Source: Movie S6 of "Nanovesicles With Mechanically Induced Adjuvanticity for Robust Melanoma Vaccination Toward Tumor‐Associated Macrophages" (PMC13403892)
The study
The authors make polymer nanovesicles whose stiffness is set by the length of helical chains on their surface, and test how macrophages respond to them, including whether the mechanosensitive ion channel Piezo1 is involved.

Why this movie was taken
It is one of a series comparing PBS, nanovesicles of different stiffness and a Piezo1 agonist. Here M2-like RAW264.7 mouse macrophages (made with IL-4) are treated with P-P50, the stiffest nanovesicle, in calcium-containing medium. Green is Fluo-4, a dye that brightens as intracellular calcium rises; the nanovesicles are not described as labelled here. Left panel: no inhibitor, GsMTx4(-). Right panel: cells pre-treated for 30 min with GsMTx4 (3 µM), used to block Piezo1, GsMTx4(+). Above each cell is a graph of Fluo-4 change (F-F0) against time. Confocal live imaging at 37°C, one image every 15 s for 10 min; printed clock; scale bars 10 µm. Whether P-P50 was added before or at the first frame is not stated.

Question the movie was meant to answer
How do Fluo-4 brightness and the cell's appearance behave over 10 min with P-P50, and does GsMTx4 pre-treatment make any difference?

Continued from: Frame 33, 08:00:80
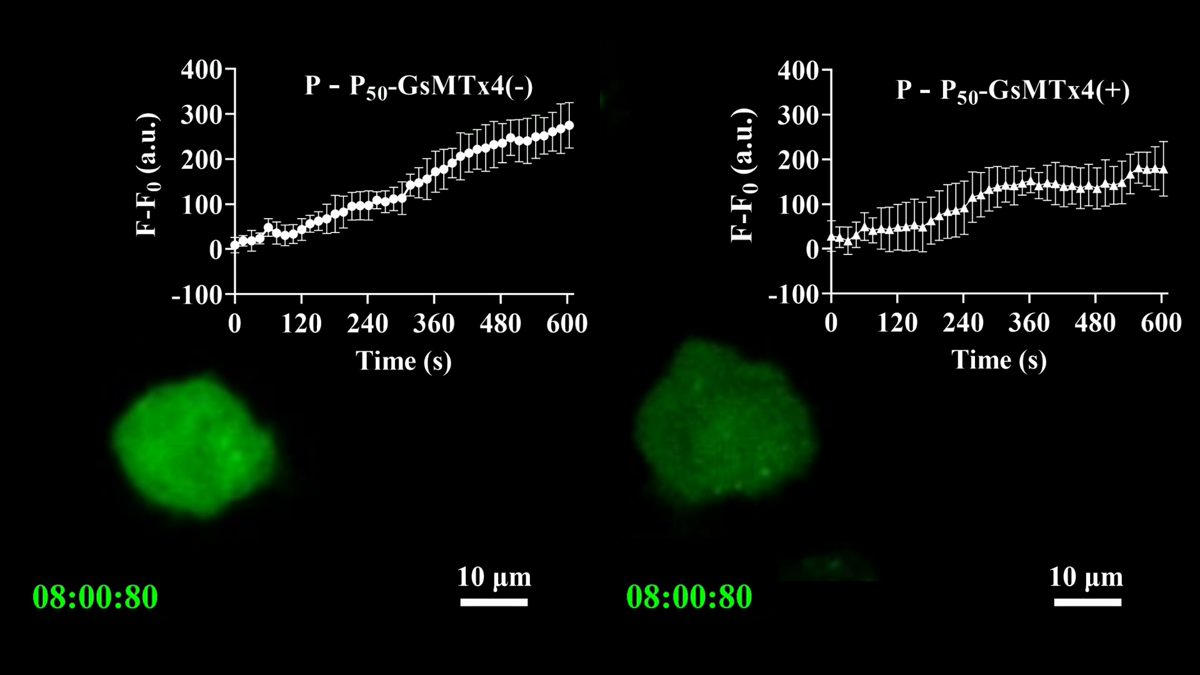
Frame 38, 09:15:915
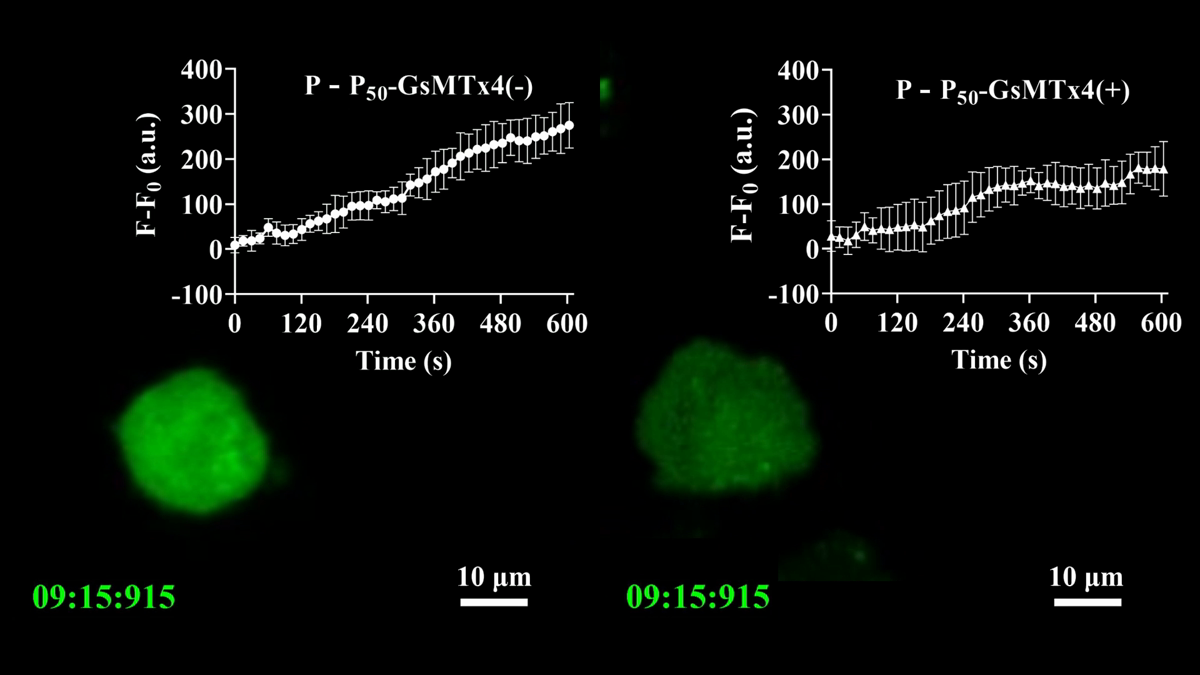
Calcium entry and removal come closer to balance without the inhibitor, while the GsMTx4-treated group starts a second, late rise. The uninhibited mean gains only about 15 units, from about 235 to 250 with a brief dip, so clearance has nearly caught up. The treated mean stays near 140-150 until about 540 s, then steps to about 180. The gap narrows and the error bars roughly touch again, which weakens the separation I stressed at 08:00. Block by GsMTx4 therefore looks partial, or a second calcium source engages late.

Neither displayed macrophage brightens clearly, so the treated group's step probably comes from other cells.

The uninhibited macrophage draws its notched flank bulge into a smoother, rounder body within about 30 s, probably by cortical actomyosin tension. A faint wisp remains beside that flank, perhaps thin membrane left attached. The treated macrophage pulls its basal edge inward while its apex stays put, so this is local retraction, not migration.

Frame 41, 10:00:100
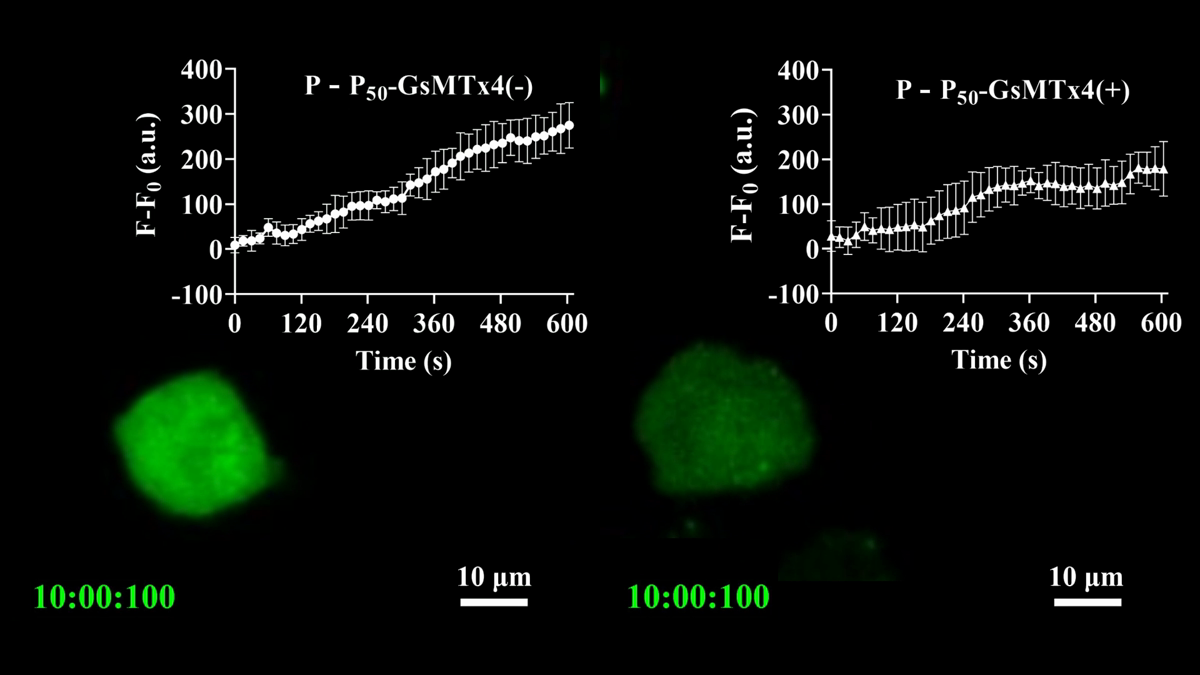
Calcium entry pulls ahead of clearance again without the inhibitor: the uninhibited mean climbs from about 250 to 275, so the near-balance I described at 09:15 was only a pause. The GsMTx4-treated mean holds near 180 after its late step. In the paper's PBS movie the means end near +20 without inhibitor and -57 with it, so a rise of this size goes with P-P50 rather than with imaging or medium alone. Set against those baselines, the two P-P50 groups end only about 25 units apart, and the final error bars overlap slightly. The GsMTx4-sensitive part is therefore small or uncertain by the end, and cannot be assigned to Piezo1 alone.

The uninhibited macrophage stays bright throughout, without a wave. Its detached-looking wisp first condenses into a knob, then the organelle-rich flank draws out to meet it while the opposite corner sharpens, making the body angular. This supports thin membrane having stayed attached there, with cortical tension pulling between anchored sites.

The treated macrophage nearly keeps its outline but dims by about 5%. Its neighbours dim too, so a focus shift or bleaching is likelier than a calcium fall.

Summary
Macrophages keep cytosolic calcium low by pumping it out and into the ER; stretch-gated channels such as Piezo1 can let it back in. With P-P50, Fluo-4 rose slowly in both conditions, as expected if calcium supply slightly outpaced clearance. Group means stayed similar until about 330 s, with the treated group briefly ahead near 255-300 s. The uninhibited mean then climbed to about 235 by 08:00 and 275 by 10:00. The GsMTx4 mean held near 140 until a late step to about 180.

The displayed uninhibited macrophage brightened diffusely by about half, and its initially dimmer, probably nuclear side matched its organelle-rich side from about 07:15. The displayed treated macrophage brightened by about two-thirds by 02:15, held until about 06:00, then dimmed to roughly 30% above its start, unlike its group mean, probably partly through focus or bleaching. Neither showed a calcium wave at 15 s sampling. Both kept remodelling their edges, probably through actomyosin, without obvious migration; the treated cell lost a strand to its neighbour by 02:45 and later pulled in its basal edge.

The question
The movie answers partly. Fluo-4 rises gradually over 10 min with P-P50, and GsMTx4 pre-treatment is associated with a smaller later rise. Frames at 00:00 and 10:00 show this best in the cells, and the graphs show it from about 360 s, most clearly near 480 s. The early rise is not prevented, and the final error bars overlap. The paper's PBS movie stays near zero without inhibitor and sinks to about -57 with it, so the rise goes with P-P50 in both conditions. Against matched PBS, the gap is about 50 units at 480 s and 25 at 600 s, so part of the apparent block may be baseline drift. Both cells stay compact while their edges change, with no consistent effect of the inhibitor on shape. One cell per condition is shown, F-F0 depends on dye loading, and GsMTx4 is not Piezo1-specific.

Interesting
1. The calcium rise may have two phases, with the later one more GsMTx4-sensitive. Early calcium could come from ER release or other channels, and later calcium from repeated Piezo1 opening. Confidence is low, because the GsMTx4 PBS baseline also falls. Test with calcium-free medium, thapsigargin, a store-operated channel blocker and Piezo1 knockout, using a ratiometric indicator.

2. Fluo-4 rises most across the probable nuclear region of the uninhibited cell. Nuclear calcium could influence transcription, but dye redistribution or a focus change could contribute. Confidence is moderate for the brightening and low for its meaning. Test with a nuclear marker, nuclear- and cytosol-targeted calcium indicators, and a calcium-insensitive volume dye.

3. Edge remodelling continues in the treated cell, whose flank processes and basal edge retract while Fluo-4 is flat or falling. Local actomyosin activity may not need a sustained whole-cell calcium rise. Confidence is moderate that remodelling persists, low about its cause. Test with a membrane-targeted calcium reporter, an F-actin marker, BAPTA-AM and blebbistatin, alongside PBS controls.

